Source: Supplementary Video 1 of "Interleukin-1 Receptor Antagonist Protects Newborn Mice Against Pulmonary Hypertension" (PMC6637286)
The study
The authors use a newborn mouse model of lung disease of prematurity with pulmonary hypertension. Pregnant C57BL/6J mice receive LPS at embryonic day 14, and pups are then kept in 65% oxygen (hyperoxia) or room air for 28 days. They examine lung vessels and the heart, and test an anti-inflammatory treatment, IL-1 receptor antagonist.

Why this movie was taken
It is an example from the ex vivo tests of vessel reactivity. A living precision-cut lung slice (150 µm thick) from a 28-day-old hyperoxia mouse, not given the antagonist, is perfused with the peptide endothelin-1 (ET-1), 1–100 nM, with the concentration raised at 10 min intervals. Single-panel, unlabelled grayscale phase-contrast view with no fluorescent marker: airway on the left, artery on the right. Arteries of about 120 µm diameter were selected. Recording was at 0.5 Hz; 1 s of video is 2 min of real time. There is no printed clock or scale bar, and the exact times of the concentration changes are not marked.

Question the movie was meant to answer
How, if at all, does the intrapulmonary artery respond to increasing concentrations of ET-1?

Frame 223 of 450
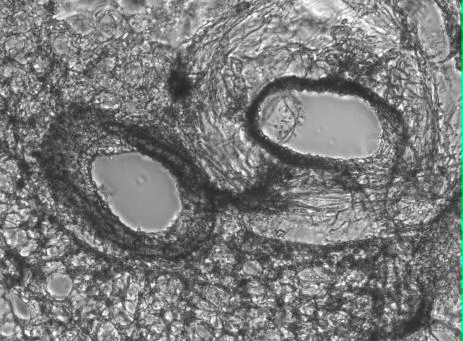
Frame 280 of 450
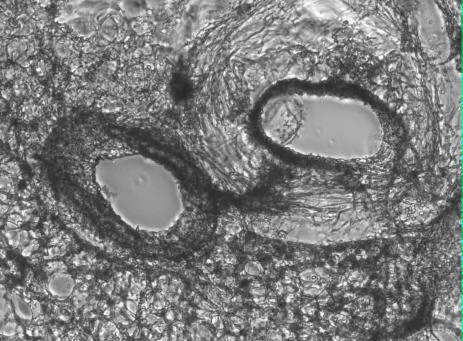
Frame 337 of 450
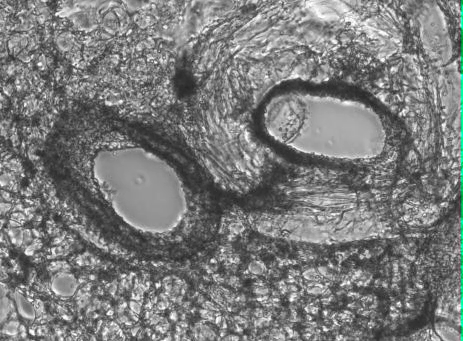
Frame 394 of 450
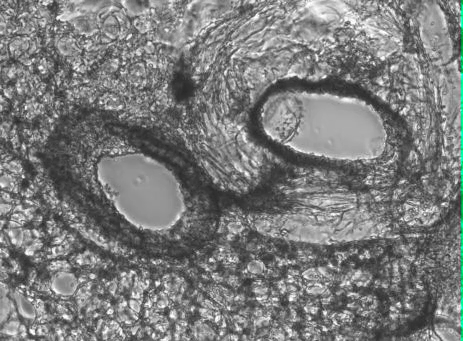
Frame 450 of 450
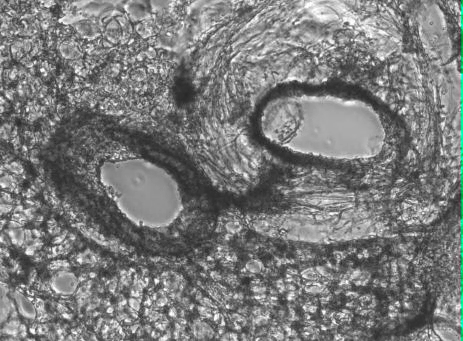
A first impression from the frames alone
The artery loosens as the airway contracts, and does not tighten again when the airway reopens. Seen: from about 345 to 354 the artery's short diameter increases in one step while the airway starts a strong contraction. The airway then reopens near 384, but the artery stays loosened until about 412. Earlier, near 288, both tubes loosened together, so their relation changes sign. Inference: a purely elastic pull should reverse when the airway relaxes. A persistent change suggests a brief stretch that detaches myosin cross-bridges, a diffusible relaxant from airway or endothelium, or a coincidence with independent arterial relaxation.

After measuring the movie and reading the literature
Artery loosens once, just before airway narrows
In one lung slice an endothelin-constricted artery widened by about 5% around one airway contraction, but it started to widen slightly before the airway closed and did not clearly widen at most other closings, so a lasting effect of the airway on the artery is not shown.

The tests needed to show that the airway loosens the artery cannot be run here: no second slice, no airway contracted alone, no cut sheath, no inhibitor. What follows concerns one artery beside one airway.

Both tubes constrict under endothelin-1. By frame 310 lumen area is about 48% of its start in the artery and 33% in the airway. The airway then goes through large openings and closings. The first reader saw the artery loosen as the airway closed near frame 345 and stay loose when it reopened.

The loosening is there. Width rises from 62.6 px at frame 343 to 66.1 at 352, with frame noise near 0.05 px. Three arterial measures have left baseline by 345, while the airway begins its fall after 346 and is half-closed at 350. That order speaks against the airway as the trigger, but the lead is only 2-4 frames and follows a small airway wobble.

Repetition is poor. Of six airway closings the artery widens clearly in one, weakly in one and narrows in four. It also loosened at 310-318 and tightened by 5 px at 415-450 with the airway nearly still. Nor was the step held: width slipped back at 353-363, then climbed through an airway opening, a closing and a pause.

A mechanical link is clear. The airway shifts the whole artery sideways, one way in six of six closings and back in four of four openings. This reverses, and a shift is not a change of calibre.

Some measurements go against separate rhythms. Between frames 150 and 300 the artery's short diameter moved with the airway (r=0.58, p<0.002). After 300 no significant link remains, yet both closings in that period go with some widening. A shared influence early and a changed relation late cannot be excluded.

I favour, at about 0.6, a slow change of the artery's own tone combined with a reversible push from the airway. The push is seen; the tone change is inferred, because nothing here measures muscle activity.

The source paper plots only pooled arterial area against concentration (Figure 3) and does not mention this event. The nearest work opened is strain mapping in mouse slices, where a contracting airway deforms tissue near vessels and leaves residual strain. What remains new is small: one paired calibre record with one clear opposite change. Recording many pairs while contracting only the airway would decide it.

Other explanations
1. Elastic deformation by the airway as the sole cause. For: sheath and artery are shifted reversibly, and some of the 345-352 widening coincides with closing. Against: widening with a still airway at 310-318; opposite signs at 289 and 346. About 0.12 as sole cause; a partial contribution is likely. I withdraw my earlier statement that it makes up half the step: the wall-by-wall split mixes shift with widening.

2. Shared drive (agonist, perfusion, temperature). For: the tubes move together in 150-300 (r=0.58, p<0.002) and at 281-288. Against: they part after 300. Concentration-change times are unmarked, so it cannot be tested. About 0.13; it may well hold before 300.

3. Stretch-induced cross-bridge detachment. For: some widening outlasts the closing at 346, and 388 widens weakly. Against: widening starts by 345; 4 of 6 closings go with narrowing; partial slip back at 353-363. About 0.07.

4. Diffusible relaxant from airway or endothelium. For: slow rise after 363. Against: same timing and counts, and perfusion would dilute it; inhibitors not tested. About 0.05.

5. Focus or segmentation artefact. For: real tracking jumps at 185-207. Against: none of that size at 343-352, where several lines and the lumen segmentation agree. About 0.03.

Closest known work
PMC4989902 (passages opened), nearest: strain mapping in mouse lung slices during methacholine contraction. Same: a contracting airway deforms its surroundings, neighbouring vessels alter the pattern, and residual strain outlasts relaxation in spokes beside a vessel. Differs: strain around the airway, no arterial calibre over time, no endothelin.

PMC1592489 (passages opened): rat slices; after U46619, acetylcholine contracts the airway and dilates the adjacent artery (NO/EDHF-dependent per abstract). Same: opposite changes in the pair. Differs: an added drug acts on both.

PMC10228656 (review, passages opened): endothelin-1 contraction of arteries in mouse slices depends on calcium oscillations and calcium sensitisation. Background only.

PMC2234075: tried, not in the open collection.

Left as new: at most a paired calibre record from one slice with one clear and one weak opposite change. Ten searches showed no paper on lasting arterial loosening after airway contraction; that is weak evidence.

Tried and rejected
My first reading, that the two walls separate an elastic signal (lower) from tone (upper), failed the check: distances were measured from a fixed centre, and splitting them into sideways shift and width shows that the shift is what follows the airway. The lower-wall correlation is strong only after 300 (r=-0.78, p=0.006) and absent at 150-300 (r=-0.02); the upper wall follows the airway at 150-300 (r=0.66). Also rejected: whole-lumen radial area, too noisy; wall widths at 185-207, false jumps; dark-spot tracking, which hit its 10 px limit; matching frames to endothelin steps, times unmarked. Static regression of width on airway after 300 explains 4%. The correlation test can find a link: it detects the shift in every window.

